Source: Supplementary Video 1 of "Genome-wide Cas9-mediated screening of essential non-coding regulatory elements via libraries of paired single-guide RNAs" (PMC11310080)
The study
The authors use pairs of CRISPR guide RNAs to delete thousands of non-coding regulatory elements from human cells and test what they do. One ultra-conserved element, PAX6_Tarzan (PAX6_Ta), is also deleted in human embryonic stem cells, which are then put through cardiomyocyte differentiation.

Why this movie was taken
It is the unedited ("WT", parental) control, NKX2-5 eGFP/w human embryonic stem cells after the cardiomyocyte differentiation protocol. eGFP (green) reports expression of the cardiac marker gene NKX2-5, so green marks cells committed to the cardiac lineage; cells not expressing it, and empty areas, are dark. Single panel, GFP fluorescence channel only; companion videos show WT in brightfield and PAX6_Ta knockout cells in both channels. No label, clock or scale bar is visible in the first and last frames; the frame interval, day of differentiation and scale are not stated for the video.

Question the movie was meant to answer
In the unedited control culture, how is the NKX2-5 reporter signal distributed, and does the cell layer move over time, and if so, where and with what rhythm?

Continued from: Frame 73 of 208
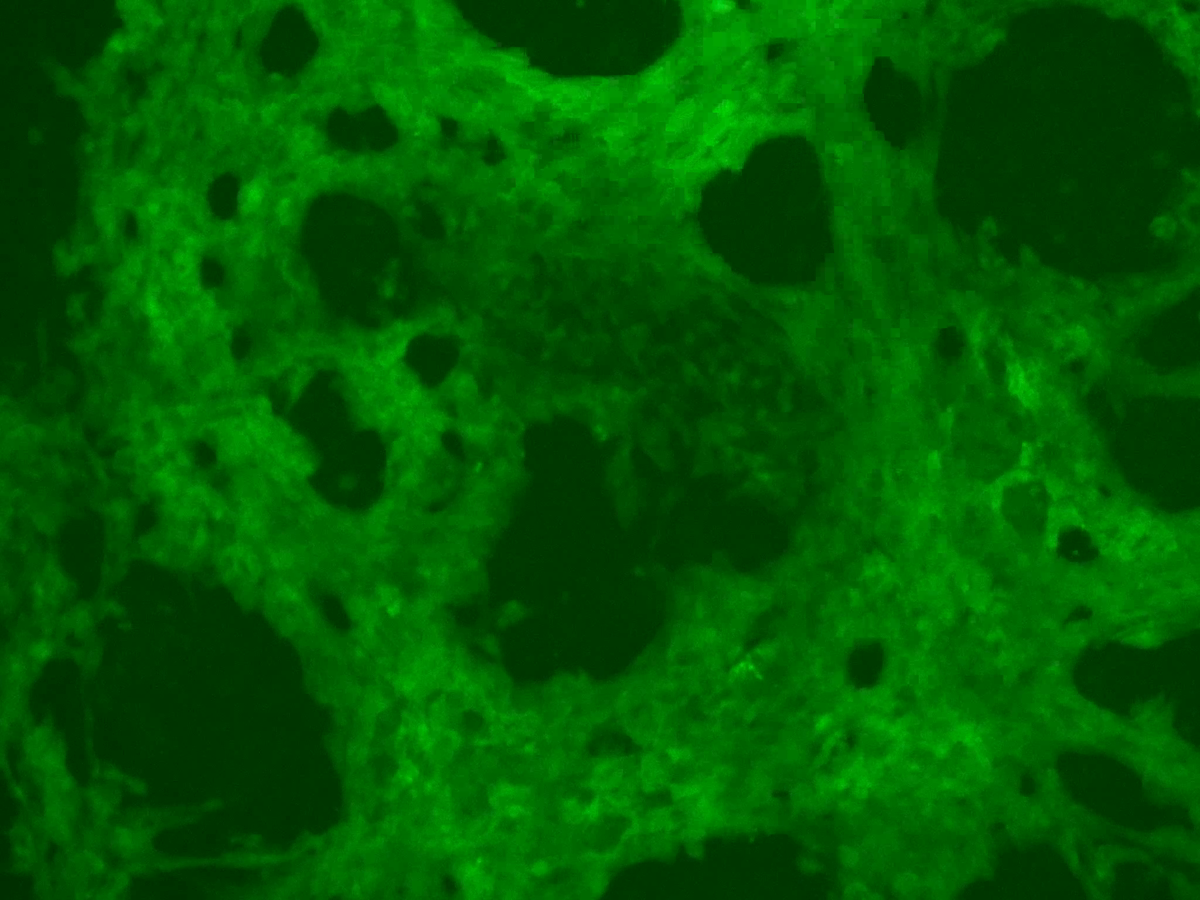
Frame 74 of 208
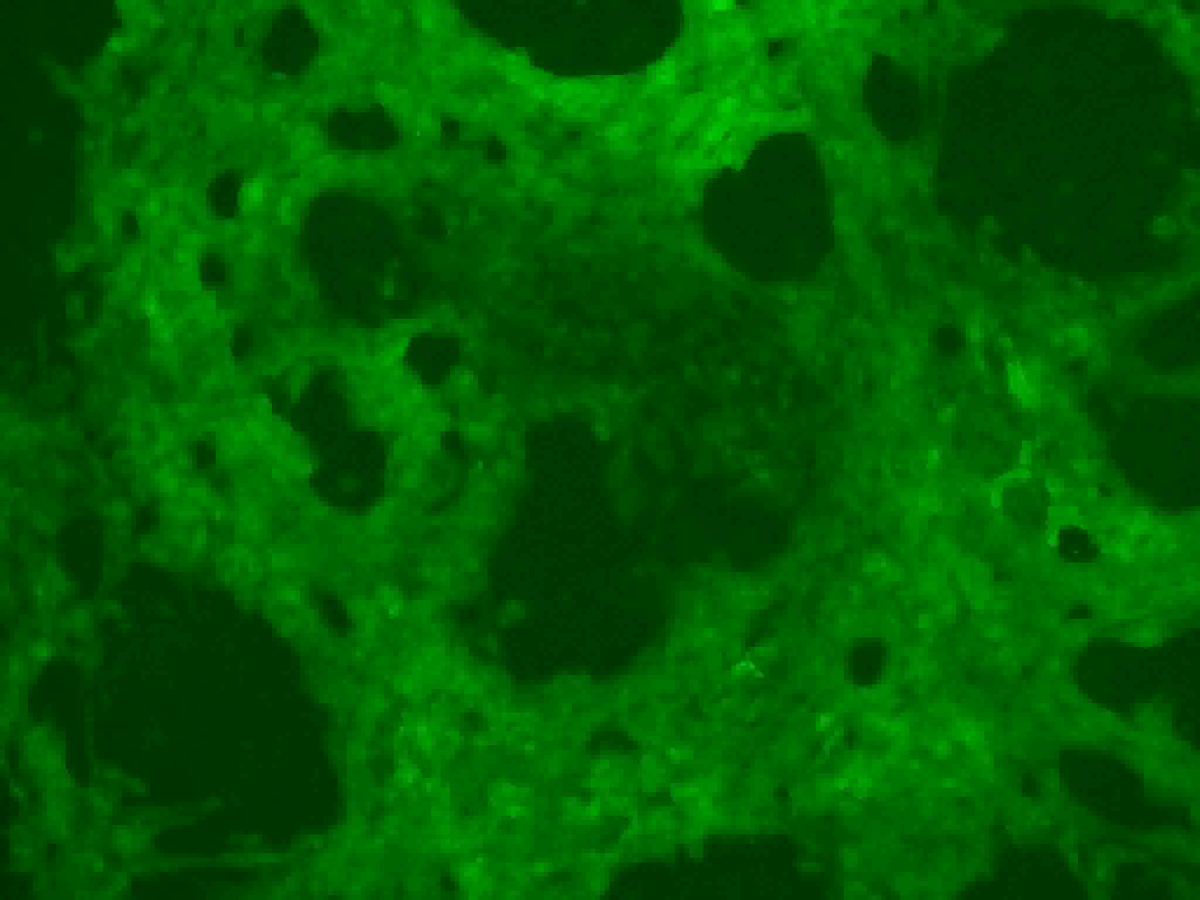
The cardiac layer is still in its second upward stroke: this single-frame step carries a small but coherent displacement, larger than the near-stillness at frame 14 and opposite in direction to the settling at frame 50. The NKX2-5-positive tissue above the weak central region shifts slightly further up and right, taking the left and lower rims of the gap it borders with it. The small upper-right gap also rises a little, and the small gaps in the upper-left tissue edge right, toward the same area, while the left and lower-left margins stay essentially in place.

This inward pull from more than one side modestly supports active shortening in the upper-right tissue, with sarcomere force probably reaching neighbouring cells through their junctions. One step cannot show whether the stroke is still accelerating or nearing its peak, and it adds nothing about regularity.

The NKX2-5 reporter pattern is unchanged; the lost cell texture and fine streaks reflect heavier compression, which may also make this step look larger than it was, not cellular change.

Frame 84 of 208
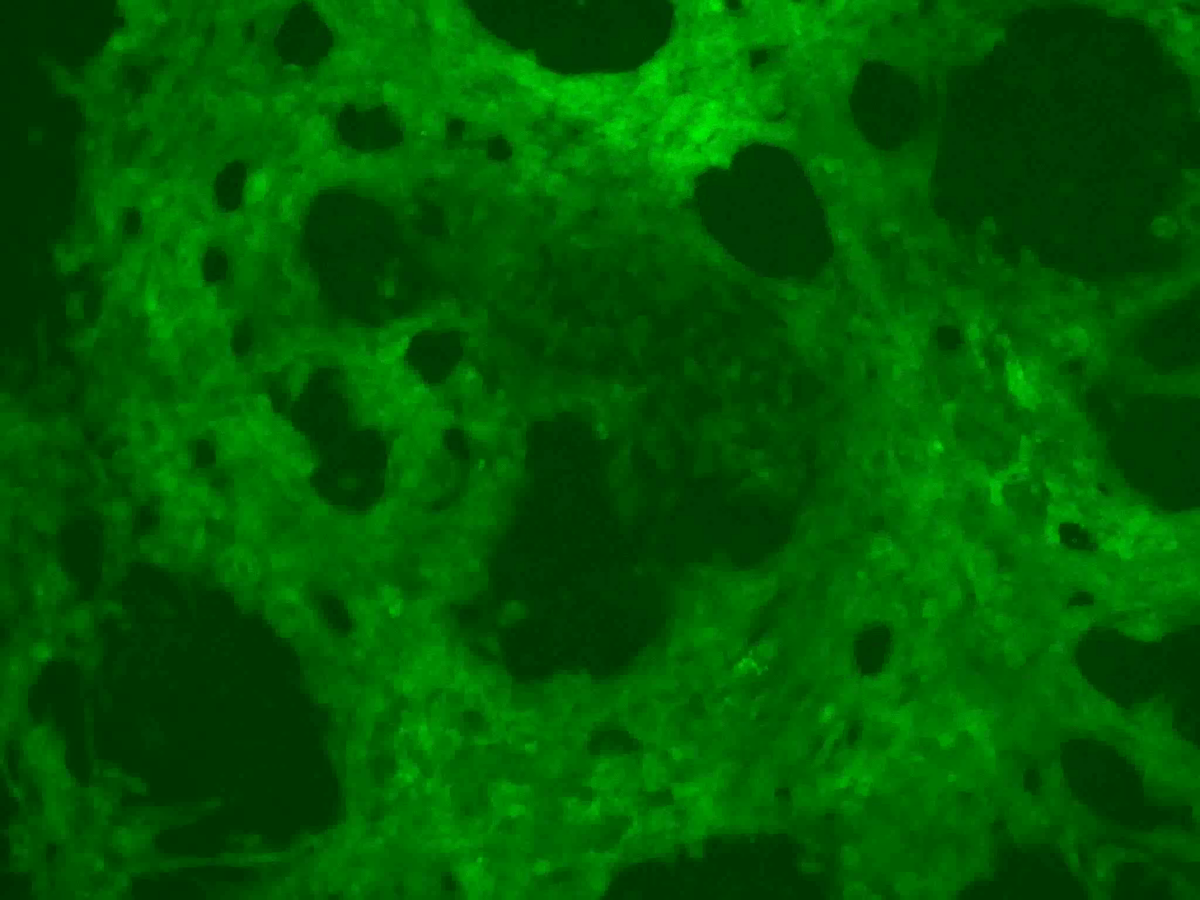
The cardiac layer passes the peak of its upward stroke and starts its third downward excursion, repeating the convergence seen around frame 38. The NKX2-5-positive tissue above the weak central region tops out near frame 77, then swings left and, increasingly, down, while tissue below its gap goes on rising for a few frames, tilting the gap. The upper-left gaps move right, the upper-right gap moves left and widens, and the topmost gap narrows, so cells are probably shortening in the brightest upper tissue. Tissue below the right-hand band rises, and its small gap becomes taller, suggesting a second active site.

This recurrence, about 45 frames after the first, supports a repeated sequence: upper-right shortening, then shortening at these sites while the upper-right tissue relaxes. The upper and right-hand areas again shrink by about a tenth, as in the previous beat. Delayed electrical conduction, slower local contraction, or a stronger early pull from the upper right that holds some neighbours stretched could explain the lag. The converging tissue brightens as it shrinks, which probably reflects compaction; the left margins remain nearly still.

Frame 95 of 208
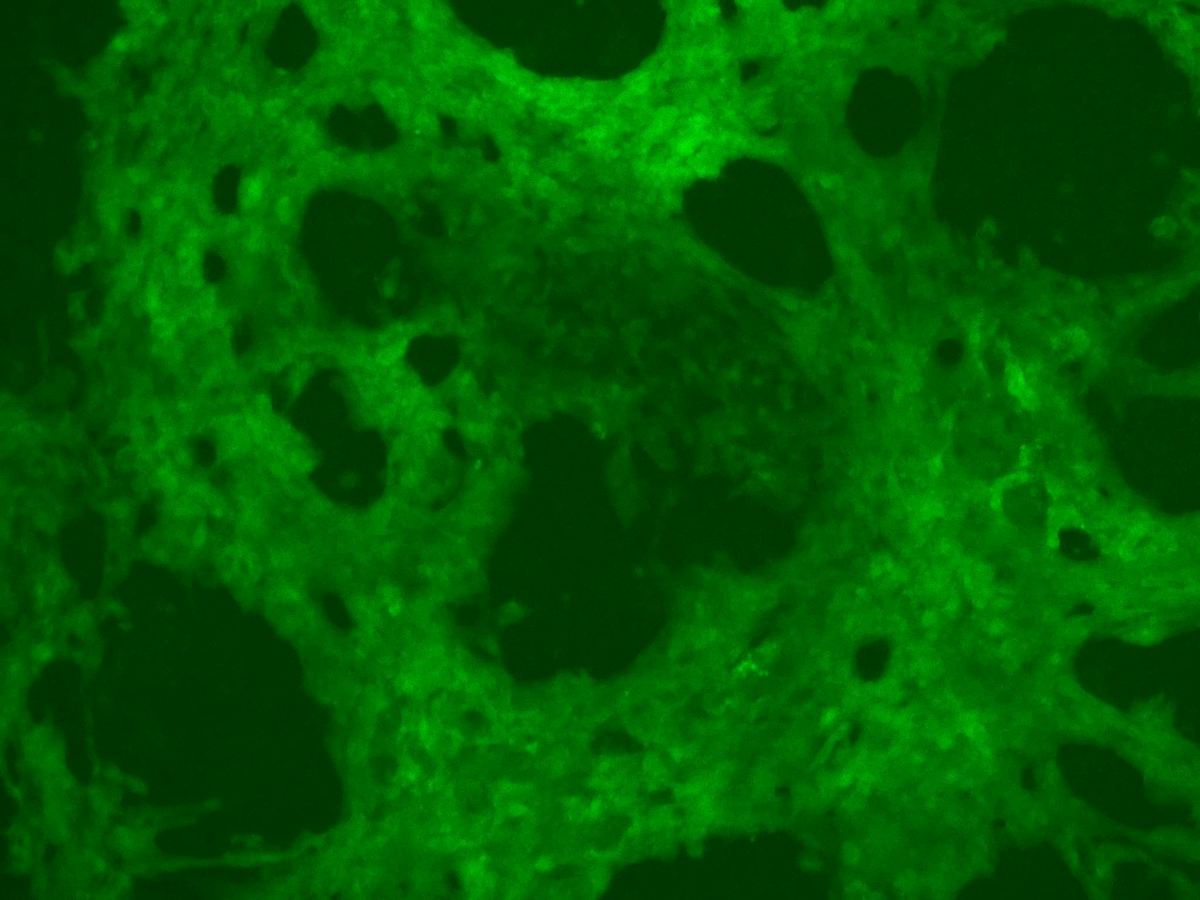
The cardiac layer moves from active shortening into relaxation, repeating the sequence that ended the previous beat about 45 frames earlier. The NKX2-5-positive tissue above the weak central region keeps moving down and left, quickly at first and then slowing after about frame 91. The gap it borders is left wider and more oblique.

The opposing movements have ended: the upper-left gaps now drift left with the topmost gap. The tissue below the right-hand band goes on rising until about frame 87, then settles, losing more than half of its displacement by frame 95, and its small gap returns from tall to rounder. Sarcomeres at both sites are probably releasing as cytosolic calcium falls, letting the stretched sheet recoil, with the right-hand site releasing a few frames later. Pulling by cells farther left could also contribute.

Because both the convergence and its breakup recur in the same order and places, the motion is hard to explain as drift and supports repeated beats at a similar interval. More cycles are needed to call it regular. The left margins stay nearly still and the reporter distribution is unchanged.

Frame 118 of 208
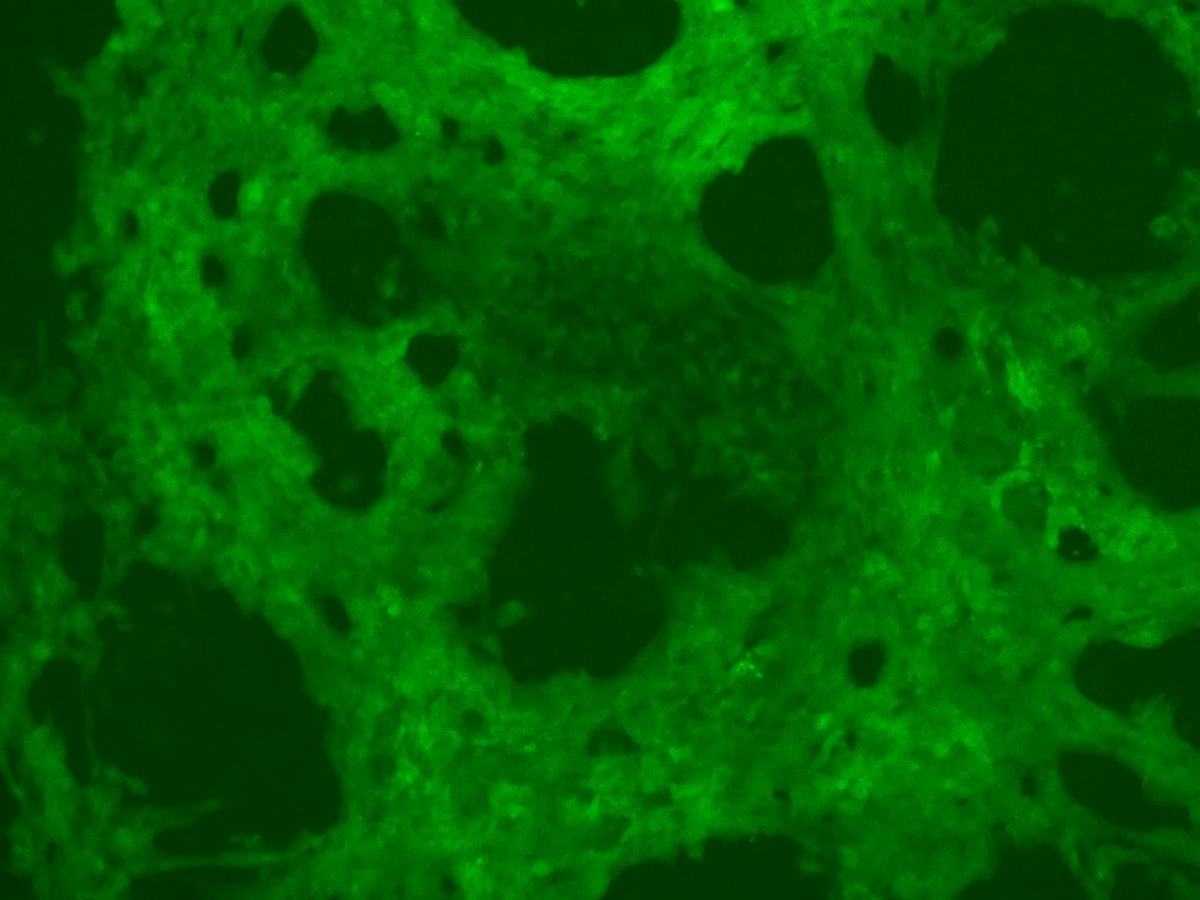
The cardiac layer finishes relaxing, rests for a few frames, then fires a third upward stroke, giving the first real support for a steady rhythm. The NKX2-5-positive tissue above the weak central region and the tissue below the right-hand band both settle slowly downward until about frame 104. From about frame 107 the upper tissue shifts right, then up and right, accelerating to the end. The oblique gap it borders becomes narrower and more upright, the small upper-right gap narrows and rises, and streaks sharpen in the tissue between them.

This stroke starts about 45 frames after the second, matching the spacing of the convergence phases. Two similar intervals suggest regular beating, although the rate in seconds is unknown. Each time, upper-right tissue shortens first and stretches the tissue around it. Excitation may reach it earliest, but motion cannot show this: in spontaneously beating stem-cell-derived sheets, contraction can start at several sites although the impulse travels in one direction [PMC7511828].

The left margins stay nearly still although their cells also express NKX2-5, so cardiac commitment alone does not predict visible motion. Reporter distribution is unchanged.

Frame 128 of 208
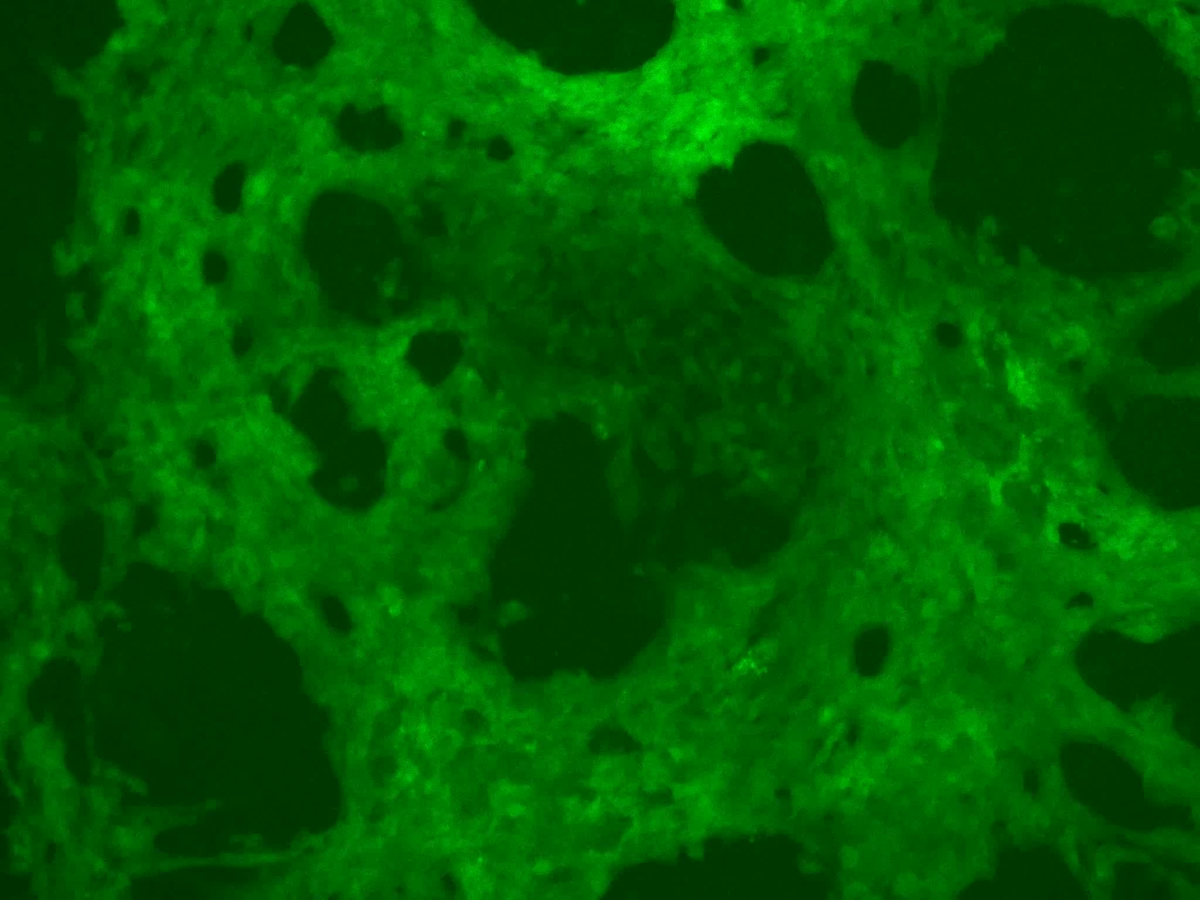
The cardiac layer completes its third upward stroke, then hands shortening on to the same two sites as in earlier beats. The NKX2-5-positive tissue above the weak central region moves up and right until about frames 121–124, then reverses left and down, faster toward the end, tilting the gap it borders. The upper-left gaps move right, the upper-right gap widens leftward and the topmost gap narrows, all converging on the bright upper tissue. In the right-hand band the lower tissue rises and its small gap grows taller, while tissue higher up starts back down after about frame 125.

This turnaround comes about 45 frames after the last, so rhythm now looks steady. The late sites keep the same lag behind the upper-right tissue; independent pacemakers would probably drift apart, so one impulse probably drives all three, most likely through gap junctions, though mechanical pull links them too. The bright upper tissue and the right-hand band are first stretched and only then shrink, whereas tissue beyond the band shrinks late without much stretching first, so being overpowered by the upper-right pull cannot explain every delay. Brightening of the converging tissue again tracks shortening, fitting compaction rather than new reporter. The left margins stay nearly still.

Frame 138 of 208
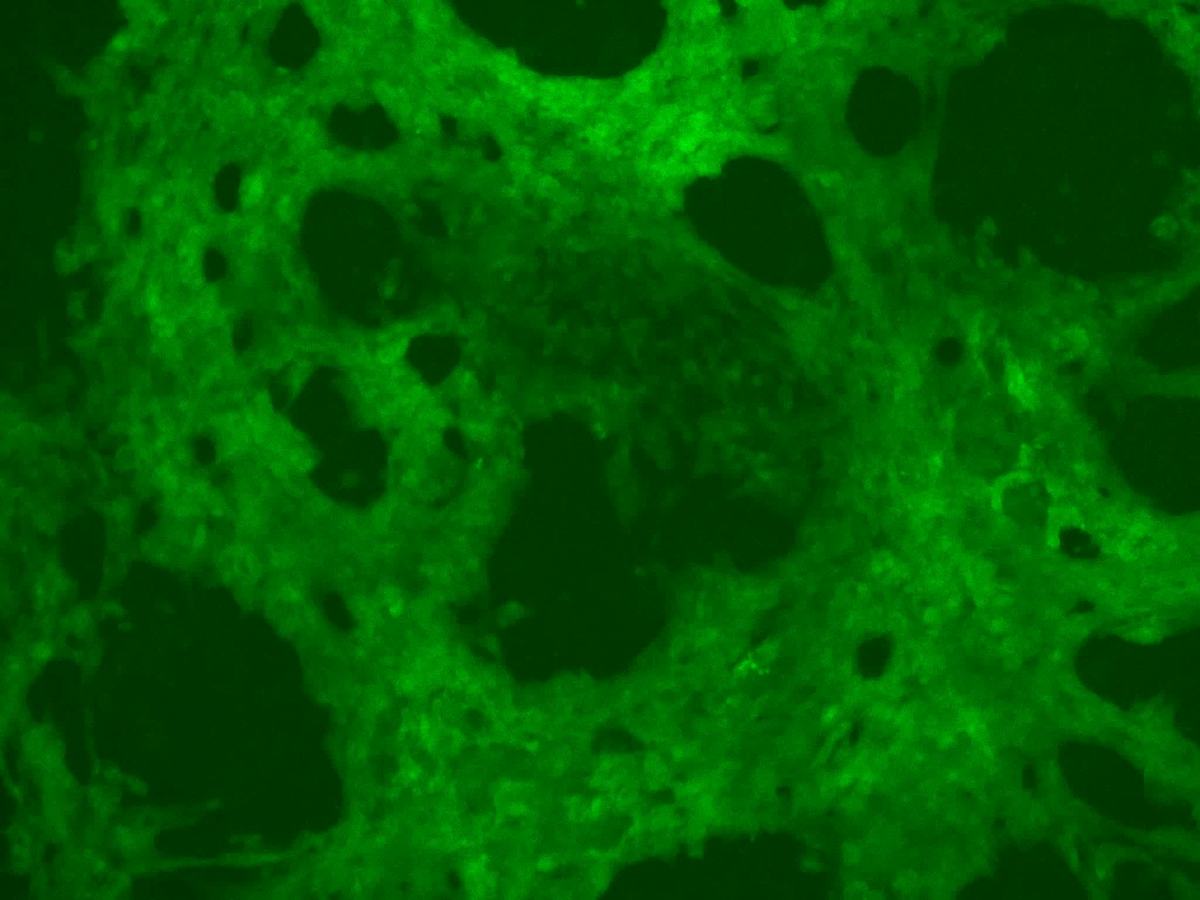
The cardiac layer goes from shortening at the two late sites into relaxation, for the third time in the same order. The NKX2-5-positive tissue above the weak central region keeps moving down and left, slowing after about frame 133 and leaving its gap wide and oblique. The upper-left gaps, which had been pulled right, drift back left with the topmost gap. The right-hand band releases last: its lower tissue rises until about frame 132 and then settles, and the small gap there goes from tall to rounder.

This sequence runs about 45 frames behind the last one. A release order this repeatable suggests that local differences in contraction timing, calcium clearance or tissue stiffness are fixed features of this sheet. The bright upper tissue dims by several percent as it regains about half of its lost area, which supports compaction rather than new eGFP as the source of its earlier brightening. The left margins remain nearly still.

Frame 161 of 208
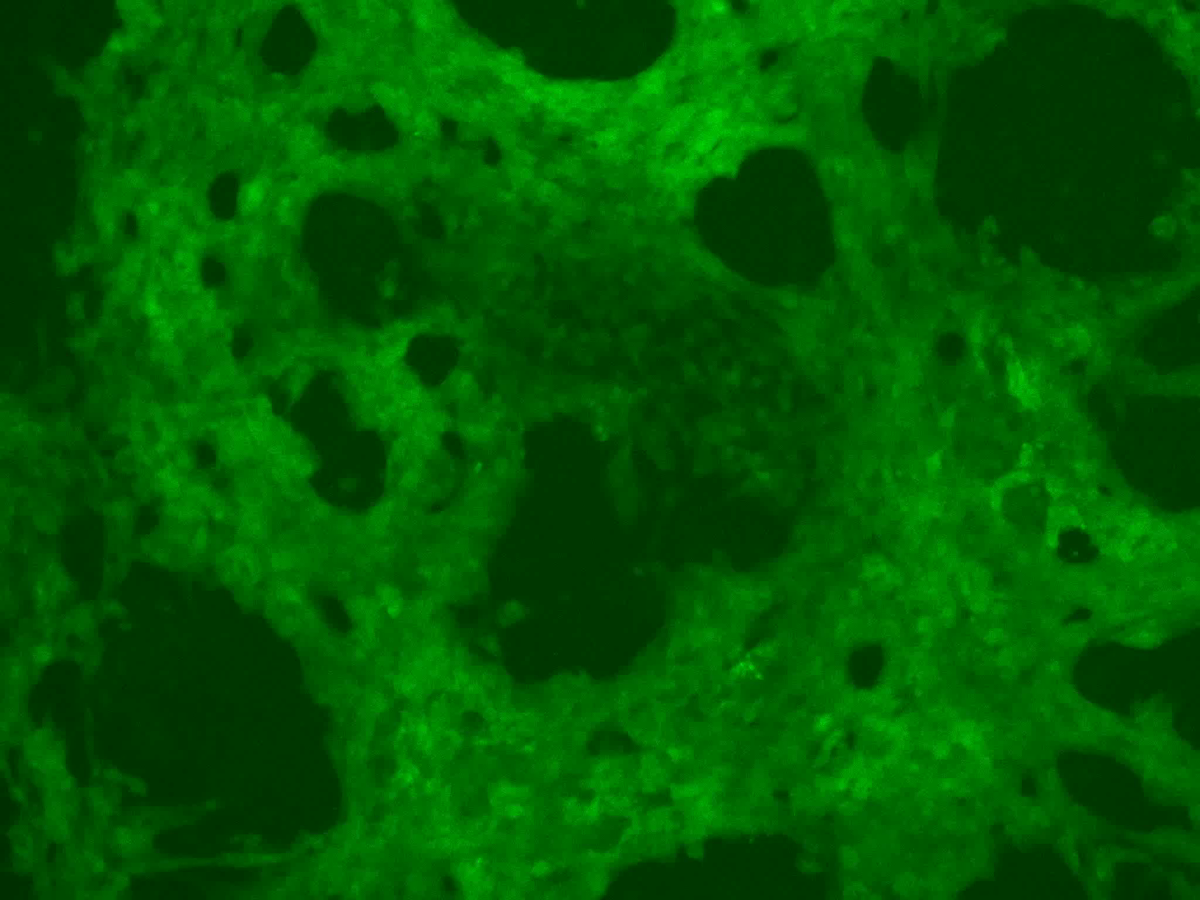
The cardiac layer finishes relaxing, rests for a few frames, then fires a fourth upward stroke from the same upper-right tissue. Until about frame 149 the bright upper tissue goes on settling downward and spreading, the topmost gap's lower rim sinks with it, the upper-left gaps drift slightly further left, and the small gap below the right-hand band moves down. The NKX2-5-positive tissue above the weak central region starts to the right near frame 153, slowly at first and then faster and upward by frame 161, so its oblique gap becomes more upright and the small upper-right gap narrows and rises.

This stroke starts about 45 frames after the third, giving a third similar interval and strengthening the case for steady beating. The quiet spell is probably mechanical rest only: in other stem-cell-derived cardiomyocytes, pacemaker currents and calcium cycling depolarise the membrane between beats until the next action potential fires. This channel cannot show voltage or calcium. The left margins stay nearly still, and the reporter pattern is unchanged.

